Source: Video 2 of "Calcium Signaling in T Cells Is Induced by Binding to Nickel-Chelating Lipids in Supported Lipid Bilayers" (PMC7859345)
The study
The authors add Jurkat T cells to supported lipid bilayers (artificial membranes on glass) containing different amounts of the nickel-chelating lipid DGS-NTA(Ni), commonly used to anchor His-tagged proteins. They vary the lipid, protein ligands and blocking, and record calcium in the cells.

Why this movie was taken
It belongs to the series on bilayers without protein ligands, here with 5 wt% DGS-NTA(Ni). The cells are Jurkat T cells (E6.1) expressing non-signaling rat CD48 and HLA-DQ8-glia-α1, loaded with the dye Fluo4-AM (grey, brighter when intracellular calcium rises). The bilayer itself is not labelled. Single panel, epi-fluorescence, 10x air objective, 100 ms exposure. Recording starts when cells are added; 150 frames over 750 s, about 5 s apart. Scale bar 50 µm.

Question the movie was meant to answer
What happens to the cells' calcium signal, if anything, after they are added to this ligand-free bilayer, in how many cells, and when relative to their arrival?

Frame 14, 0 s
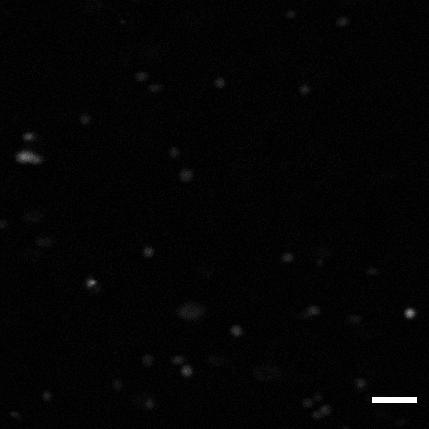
Jurkat T cells are arriving on an artificial membrane that carries no protein ligand, and most are at a low Fluo-4 signal, consistent with resting calcium. In a T cell, engagement of the T-cell receptor normally triggers Lck and ZAP-70, then PLCγ1, which makes IP3. IP3 empties calcium from the endoplasmic reticulum, and STIM1 then opens Orai1 channels in the plasma membrane, so cytosolic calcium rises within seconds to a minute or so and can stay high. Fluo-4 reports the end of that chain, whatever started it. With no ligand for the receptor here, a neutral bilayer should leave the cells quiet; the test is whether 5 wt% nickel-chelating lipid does too.

About three dozen cells are visible, mostly dim and well separated. Some are compact and round, so they have probably reached the bilayer, while others are wide, faint blurs or stretched smears, as expected of cells still sinking or drifting above the focal plane. A few are already brighter. They could have raised calcium, but heavier dye loading or damaged, leaky membranes would look the same in one frame. Because cells land at different times, each cell's response must be timed from its own arrival.

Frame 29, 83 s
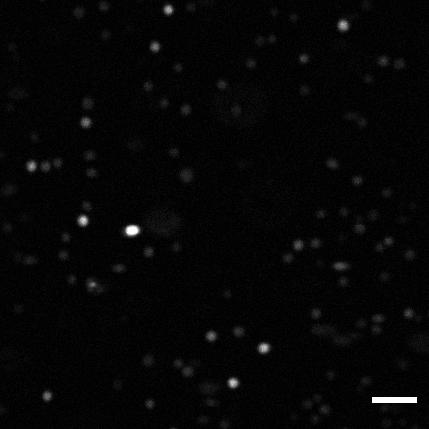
A minority of Jurkat cells have begun raising cytosolic calcium after settling, although the bilayer offers no protein ligand. At least six cells sat dim in nearly fixed positions, then brightened sharply between one sampled frame and the next: one between 17 and 28 s, another between 28 and 39 s, and others by 55 to 72 s. Because each rose in place, unequal dye loading or sinking into focus explains these poorly. Two have since partly faded, while others remain high, so calcium is probably cleared or sustained differently from cell to cell.

The visible population has more than doubled, and most cells, including several present since 0 s, stay dim. Contact is therefore not yet sufficient, or their delay is longer. A few very bright cells arrived already bright and cannot be timed. Abrupt entry fits store release followed by Orai influx, but a membrane leak remains possible; whether the nickel lipid is the trigger needs a nickel-free bilayer for comparison.

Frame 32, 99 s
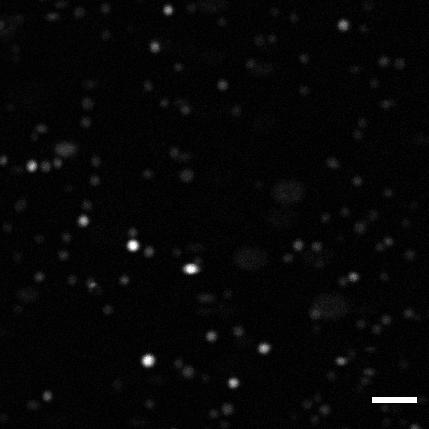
Another settled Jurkat cell has just switched on its calcium signal, again without a protein ligand. This cell, below and left of the centre of the field, held its place dim from before 0 s through 83 s, rose slightly by 88 to 94 s, then became one of the brightest cells by 99 s. So its delay after arrival exceeded 95 s, yet most of the rise took about 5 s, probably as Orai influx followed a first store release. A long wait followed by an abrupt rise looks like a threshold being crossed, not a signal building steadily from first contact.

Another responder, in the upper left, fell back over the same interval to about its resting neighbour's level, and one in the upper right also dimmed. Because other cells stay bright, bleaching is unlikely; pumps (SERCA and PMCA) probably cleared the calcium. That reversal argues against lasting leaks in these two, though dye loss is not excluded.

The new bright cell near the centre is not a timed response: it sharpened from a faint blur as it sank into focus, apparently already calcium-high or heavily loaded. Most cells, including new arrivals, remain dim.

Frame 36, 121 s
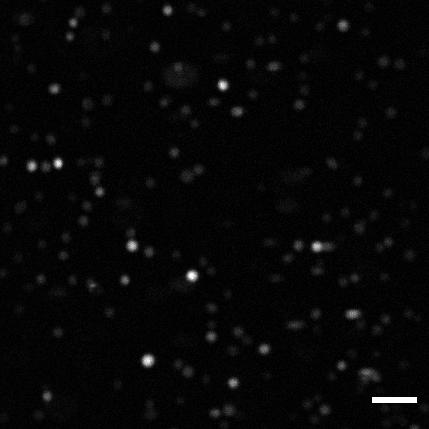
Calcium signalling keeps starting cell by cell as Jurkat cells settle, while earlier responders clear theirs. Two fixed cells rise clearly: one in the left-hand row goes from dim at 99 s to very bright by 110 s, and one above the centre, already slightly raised, climbs over the same 11 s. Both stay high at 121 s. A third, right of centre, brightens between 116 and 121 s; a dim cell drifting past may add some light, so this one is provisional.

In the left-hand row, the adjacent cell stays dim throughout, so the signal is not spreading between neighbours. Each cell probably crosses its own threshold for store release and Orai entry.

One bright cell in the left half fades over about 10 to 20 s to near-resting level, and another beside it partly dims, while the brightest cell below stays high. Pumps probably outpace calcium entry in the fading cells. Most settled cells remain dim, so responders are still a minority.

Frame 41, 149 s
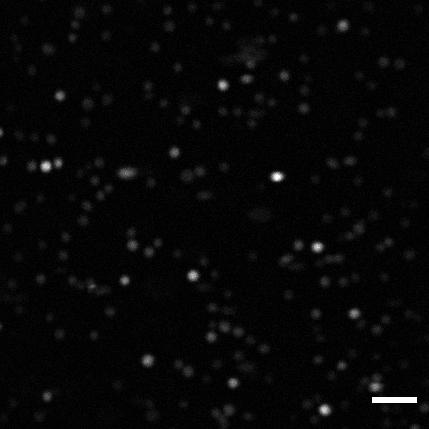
Jurkat cells keep starting unsynchronised calcium rises on the ligand-free bilayer. The middle cell of the left-hand row, dim beside a bright neighbour since shortly after 0 s, rises slightly from about 132 s and is very bright by 149 s, so its delay after settling exceeded 130 s. Both neighbours are fading by then, and one had been bright beside it for nearly all that time, which again argues against direct spread, though a slow influence is not excluded. A settled cell near the lower right edge climbs from 132 to 143 s and stays high.

One cell above the centre shows most of a pulse: it rises from 121 to 132 s, then falls well below its peak by 149 s. Store release followed by pump clearance, with weak or short-lived Orai entry, would fit. A cell left of and below the centre, which peaked near 110 s as it settled and had faded by 138 s, rises again by 149 s, so at least one cell can refire within about 40 s. Several earlier responders also dim while others hold, so signal duration varies.

The provisional responder right of centre is now confirmed, staying bright after the drifting cell leaves. The brightest newcomer, drifting into focus near the centre, arrived already bright. Most settled cells remain dim.

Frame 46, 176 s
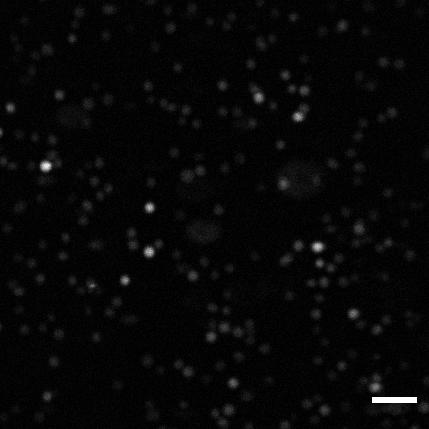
New firing and calcium clearance run side by side: several earlier responders decline between 149 and 176 s while at least four settled Jurkat cells switch on. One, left of centre, climbs from a modest signal through 171 s to bright by 176 s; it had sat in place since before 0 s, a wait of over 170 s. Another, above the centre, is dim until 165 s, raised at 171 s and bright at 176 s, some 50 s after it appeared there. A third, right of centre and close below the long-lasting responder, was barely visible at 149 s, rises by 160 s and is already fading by 176 s; it too had been in place since before 0 s. A weaker one rises at the left edge by 176 s. Drifting cells came to rest against the second and third just before they rose; contact might have helped, but this could be coincidence.

The newcomer near the centre, very bright on arrival, settles and drops steeply from 154 to 165 s while staying compact. It therefore probably arrived with high calcium, not simply heavy dye loading, so landing cannot have started that signal.

The middle cell of the left-hand row stays high as its neighbours return toward rest, and the responder right of centre also persists, consistent with continuing Orai entry. Elsewhere pumps probably outpace entry. Most settled cells remain dim.

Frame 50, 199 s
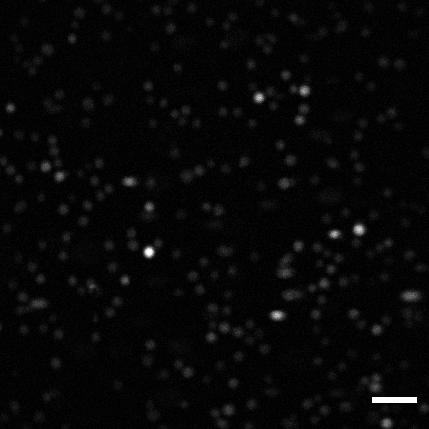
Jurkat cells keep replacing one another in the responding minority, with new calcium rises offsetting steep declines. An upper-right cell, only modestly raised at 176 s, is bright by 182 s and stays high; it had been in place for over 200 s. Another, right of centre, in place since soon after 0 s, is slightly raised through 193 s, then jumps by 199 s, so its main rise came more than 180 s after it settled. A close neighbour brightens over the same 5 s, but it had only just arrived and shifted slightly beforehand, so its timing is provisional.

The two cells that switched on by 176 s, left of and above the centre, climb further by 182 to 188 s and remain high at 199 s, as continuing Orai entry would allow. Meanwhile the bright responder right of centre falls toward rest by 188 s, and one near the left edge drops sharply within about 5 s. Entry has probably weakened there while pumps clear calcium.

Several newcomers, including a very bright one below the centre, sharpen while still drifting; their signals cannot be credited to landing. Most settled cells remain dim.

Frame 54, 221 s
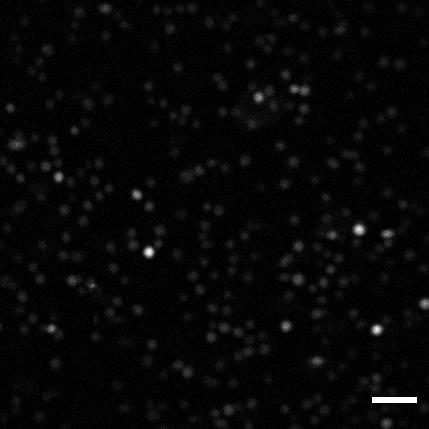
Calcium signalling continues as scattered single-cell events, and clear new firing is sparse. The clearest first response is toward the lower right: a cell settled and only modestly raised at 199 s becomes very bright by 204 s and stays high. It had been in place for about 165 s. A cell in the upper-right group also brightens by 221 s as its touching neighbour declines, but with one sample this is provisional.

In the left part of the field, a recently arrived cell rises in two steps: it is partly raised at 199 s, slips back a little at 204 to 210 s without returning to rest, and climbs again by 221 s. Partial store release followed by a stronger round of release and Orai entry would fit, but the first step is small and a second cell settles beside it then, so it is not firm evidence of oscillation.

The very bright newcomer below the centre comes to rest by 210 s and then dims, so its calcium probably began rising before landing. A newcomer left of centre also arrives already raised and holds that level. Right of centre, one recent responder stays high while its provisional neighbour fades within about 15 s. Most settled cells remain dim.

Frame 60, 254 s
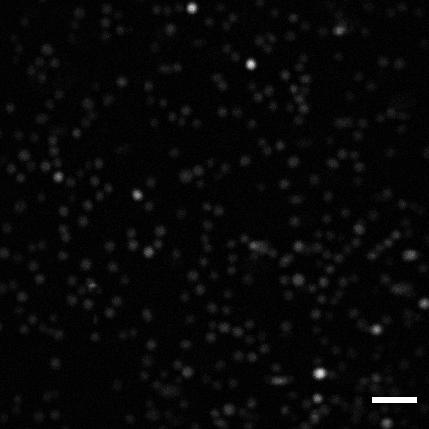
Three Jurkat cells start strong new calcium rises, and at least two more give weaker ones, while several earlier signals decay; one now gives a short delay after arrival. Low in the field, a dim cell still drifting at 221 s comes to rest by about 232 s, stays modest at 237 s, then becomes the brightest cell by 243 s. It fires roughly 5 to 15 s after settling, so the delay varies widely between cells. Two settled cells fire much later, about 200 to 240 s after they first appeared: one in the upper half is slightly raised at 243 s and very bright by 248 s, and one at the top edge jumps between 248 and 254 s.

These rises take about 5 s, whereas three bright responders fade gradually over 20 to 30 s, as expected if store release and Orai entry act quickly while pumps clear calcium more slowly. The cell left of centre that arrived raised stays high throughout, so bleaching explains the declines poorly. The two-step riser in the left part peaks near 232 s, then decays.

The provisional upper-right rise at 221 s had faded by 226 s, so it should not count as a sustained response. Most settled cells remain dim.

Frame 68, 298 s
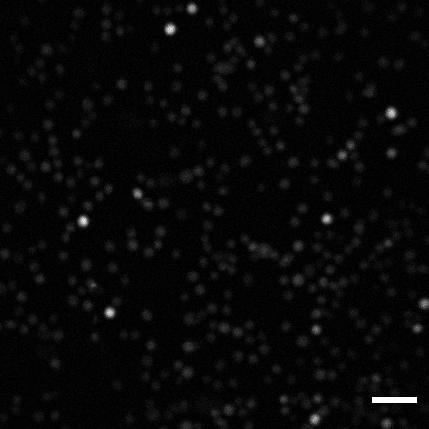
New calcium rises become more frequent: about ten settled Jurkat cells switch on between 254 and 298 s, as older signals clear. One at the bottom jumps by 259 s, one in the lower left by 281 s, and two more, left and right of centre, by 292 s. Near the top, one climbs through 292 s to very bright at 298 s, while one in the upper right jumps in that last step. These six had been in place for roughly 150 to 260 s, so they waited minutes, not seconds. The growing settled population may explain the extra events, because the rate per settled cell rises only slightly; at any moment only about a dozen of several hundred cells are clearly bright.

A seventh, right of centre, shows a pulse: raised at 276 s, bright at 281 s and fading by 292 s. A newcomer had just settled beside it, so contact may have contributed.

The brightest cell at 254 s is near rest by 281 s, whereas the top-edge cell stays raised, so pumps and Orai entry probably balance differently in each cell.

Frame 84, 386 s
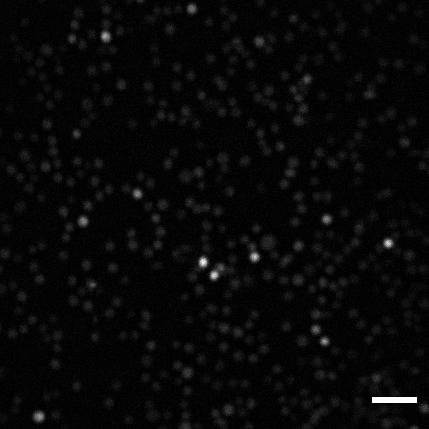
Jurkat cells keep entering and leaving the calcium-high state at about the pace seen before 298 s: nearly twenty settled cells switch on over 88 s, and a similar number fall back, so the bright group stays at about a dozen. One in the upper left fires by 331 s and one at the right, creeping up since 298 s, by 353 s. Both had been in place for about 310 s, so delays can exceed five minutes.

Just below the centre, one cell is bright by 353 s and a settled neighbour, not touching it, by 386 s. A slow local influence is possible, but dim cells lie equally close. A third bright cell nearby emerged from a moving cluster, so its timing is provisional. One at the lower left, dim in the same place since about 99 s, jumps between 364 and 369 s, so landing did not start its signal directly.

One lower-right cell rises by 314 s, holds past 342 s and nears rest by 386 s, as a bout of Orai entry followed by pumping would give. The responders left and right of centre, on since 292 s, remain raised, probably through continuing entry. Most cells stay dim.

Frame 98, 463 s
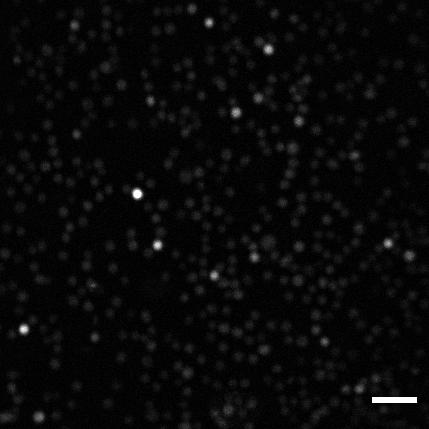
Calcium signalling keeps turning over in a minority of Jurkat cells, and one cell now fires on top of a sustained signal. The cell left of centre that arrived raised by about 210 s holds a plateau through 430 s, climbs by 452 s and is among the brightest cells by 463 s. This fits renewed store release or stronger Orai entry in a cell that never recovered since landing. A cell at the lower left fades by 414 s and rises again at 436 s, probably an oscillation.

About twenty settled cells switch on, scattered through the whole interval, against a similar number returning toward rest. Half of them had been in place for about 300 s or more before firing, and the longest wait is over 400 s. Such a spread fits cells that fire at random long after contact better than a timed response to landing.

One upper-left cell completes a pulse, bright at 414 s and near rest by 463 s, whereas the responder at the right, on since 353 s, stays raised beyond 100 s. Pumps probably reset the first, while entry sustains the second. The responder left of centre that switched on at 292 s, a different cell, is back to rest by 419 s. Most cells remain dim.

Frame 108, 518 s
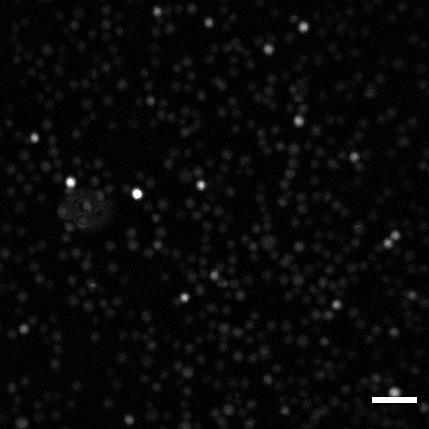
Calcium signalling continues at a steady pace, with about fifteen settled Jurkat cells switching on in 55 s and a similar number clearing. Repeat firing is now clearer: two cells rise, fall back and rise again. A lower-left responder dims from 474 to 491 s, is bright again by 502 s and has faded by 518 s. One below the centre switches on by 474 s, peaks at 480 s, partly falls, then climbs again by 518 s. Repeated store release and pump clearance, about 35 to 50 s apart, would explain both and argue against lasting leaks in these cells. The cell left of centre instead stays intensely bright throughout, at the camera's ceiling, probably through continuing Orai entry.

The first-time responders lie in many parts of the field, and half had been in place for about five minutes or longer. One at the left, bright by 507 to 513 s, borders the haze of a large, out-of-focus object passing overhead. The haze is too faint to explain its brightness, though a disturbance by the object cannot be excluded. Several older signals decay, and most cells remain dim.

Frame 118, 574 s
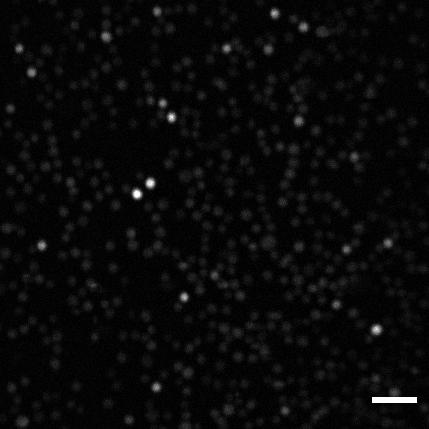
Calcium firing continues among settled Jurkat cells at about the pace of the previous interval: roughly seventeen switch on in 56 s, scattered from the top edge to the bottom, while others return toward rest. Three near the top are bright by 546 s, and others at the left, lower right and above the centre by 557 s. All had been in place for more than four minutes, so landing itself is far in the past for these responders. The close neighbour of the long-lasting cell left of centre stays dim through 557 s, then becomes very bright by 574 s. It sat for over 350 s near that calcium-high cell without firing, which argues against rapid spread.

Below this pair, one cell shows a complete pulse: raised at 524 s, peaking near 540 s, close to rest by 574 s, probably store release followed by pumping without lasting Orai entry. It lies near the passing object's route, so disturbance is possible. However, most cells along that route stay dim and many responders are far from it, so the object cannot explain the wider activity. The lower-left and below-centre repeat responders fire again, each about 40 to 50 s after its last peak, as calcium oscillations would. Most cells remain dim.

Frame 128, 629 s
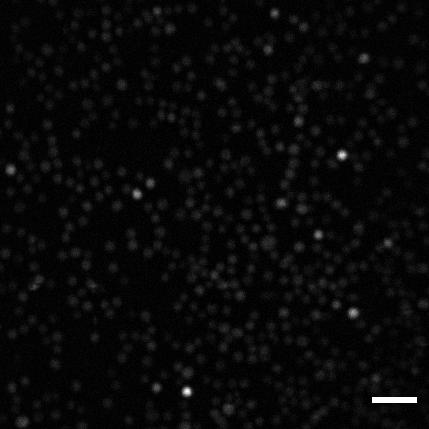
Calcium clearance now outweighs new firing: about sixteen signals fall back toward rest while about six settled Jurkat cells switch on. The brightest lower-right cell is near rest by 612 s, and most of the upper-left responders have also faded by then. The pair left of centre both dim, yet the long-lasting member stays raised more than 400 s after it arrived already high. Orai entry has probably weakened in that cell without closing fully. Fresh cells still reach high brightness, so bleaching cannot explain the general decline.

One cell at the lower right starts rising by 601 s and is bright by 612 s, one right of centre jumps by 607 s, one at the left edge climbs more slowly from about 607 s, and one at the bottom jumps between 618 and 629 s. All had sat in place for more than three minutes.

In the right half, a very bright cell at 629 s starts rising at 612 s as a touching cell, which had been pulsing for over 60 s, fades. Both keep their places, so these are two neighbours, not one displaced cell. The new one had itself pulsed near 281 s, then stayed dim for about 300 s, so it refires. A short-range influence from its neighbour is possible, but other adjacent cells stay dim. Most cells remain dim.

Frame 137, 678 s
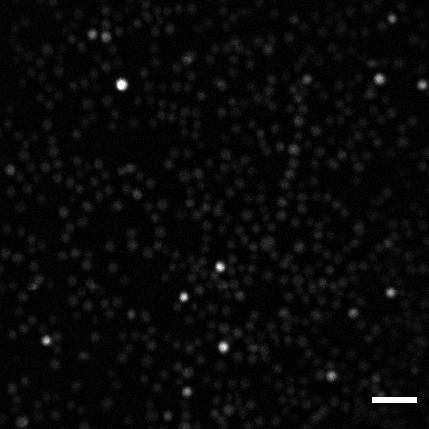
Calcium firing picks up again late in the recording: about eighteen settled, dim or only modestly raised Jurkat cells switch on between 629 and 678 s, three times as many as in the interval before. In the upper left, one cell is slightly raised at 662 s and the brightest by 667 s. Others switch on at the top corners by 656 s, at the right by 667 s, and near the centre by 678 s. Half had been in place for more than six minutes, so long delays persist even as arrivals slow. The below-centre repeat responder, quiet for about a minute, fires again by 673 s.

Just below the centre, one cell gives a complete pulse: raised at 634 s, peaking near 640 to 650 s, near rest by 673 s, probably store release with brief Orai entry. A neighbour about 15 µm away fires by 678 s, after that signal has faded. A slow influence is possible, but other close cells stay dim.

The pair left of centre is now close to rest, so even the long plateau ended, probably as Orai entry closed. The bright cell in the right half also recovers in place, arguing against a lasting leak there. Most cells remain dim.

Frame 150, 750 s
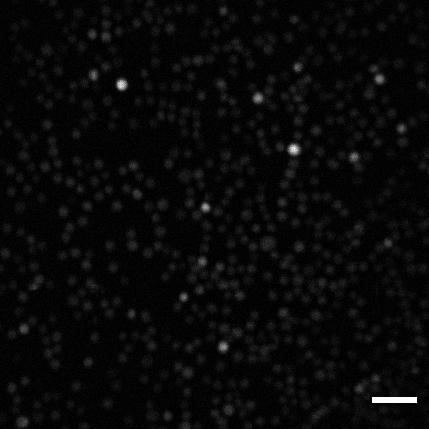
Calcium firing continues to the end, and clearance again outpaces it by 750 s: about fourteen signals fall back while about eight settled Jurkat cells switch on. One in the upper right-centre, partly raised by 684 s, jumps to very bright by 689 s and holds past 739 s, probably through Orai entry. One near the centre jumps by 700 s after sitting dim in the same place for about 500 s. Several of the others, near the left edge by 695 s, just below the centre by 700 s and above the centre from 728 to 739 s, have fired before, so a recovered cell can respond again minutes later. Two more, in the upper half, rise at 728 and 739 s without moving.

The responders of 678 s recover at different rates: the one just below the centre nears rest by 750 s, while the upper-left one stays raised for over 80 s.

Over the recording, the ligand-free bilayer carries asynchronous, often reversible calcium signals. About a dozen cells are bright at a time, but roughly one settled cell in five switches on at least once. Delays run from about 5 to 15 s to more than 500 s, typically about four minutes. Without a nickel-free bilayer, this movie cannot assign the trigger to the nickel lipid.

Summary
Jurkat T cells settle on a nickel-lipid bilayer without protein ligand, and a minority raise cytosolic calcium, reported by Fluo-4. The clock's 0 s is not the start of cell addition: cells had been landing for 13 earlier frames, about 65 s. About three dozen cells are visible at 0 s, about 340 by 254 s and over 500 at the end. New onsets continue, unsynchronised, to 750 s. Counts rise with the settled population; per cell, firing is fairly steady at 3 to 4 onsets per 100 cells per minute from 254 to 574 s and 629 to 678 s, with lulls at 574 to 629 s and after 700 s.

A typical rise takes about 5 to 10 s. Signals stay above half height for about 40 s in a median cell, but beyond 100 s in some. Store release sensed by STIM1 and entry through ORAI1 follow T-cell receptor stimulation (PMC7468131); that sequence, and clearance by pumps, is inferred here. Reversibility argues against lasting leaks in many responders. Cells that never fired dim by about 14% from 254 to 750 s, so bleaching or dye loss contributes slightly.

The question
Yes for the signal, not for its trigger. Of about 580 settled cells tracked, about 120 (a fifth) go from dim to bright in place at least once, giving roughly 145 timed onsets. Counting cells raised on or soon after arrival, up to a third are bright at some point. Only about 3% are bright at once late in the movie.

First responses come from about 5 to 15 s to more than 500 s after a cell appears in place, with a median near 250 s, and no burst follows landing. In the companion movie on the activating antibody OKT3, measured the same way, about 70% respond, mostly 50 to 200 s after landing. In the other ligand-free movies about 23% respond at 2 wt% and 39% at 10 wt% nickel lipid; only about 3% respond on the BSA-blocked 10 wt% bilayer, although it carries a receptor ligand. So the unblocked surface probably drives much of this activity. These are single recordings without a nickel-free bilayer, so nickel itself is not isolated.

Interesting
1. Repeat firing. About as many cells fire twice as chance predicts (18 seen, about 17 expected if all settled cells fire at one rate), so a large predisposed subset is not needed. A few exceptions look oscillatory: one cell below the centre peaks five times, at 480, 529, 568, 673 and 717 s, and one at the lower left four times. Fairly sure. Track longer with ratiometric calcium imaging, and compare receptor levels.

2. Very long delays. One cell near the centre sits dim from about 193 s and fires by 700 s. Other work proposes that large bilayer contacts trigger receptors without ligand, with a probability that rises with contact size (PMC6628812); slow contact growth or a random threshold could give such waits. Sure of the delays, guessing the cause. Image contact area and CD45 exclusion alongside calcium, and test receptor-deficient cells.

3. Diverse durations without spread. Pulses coexist with long plateaus; the brightest cell left of centre arrived already raised by about 210 s, surged at 452 s and recovered only after 640 s. Onsets do not cluster among neighbours beyond chance, so each cell seems to decide alone. Remove external calcium or block Orai1 to test whether entry sets the duration.

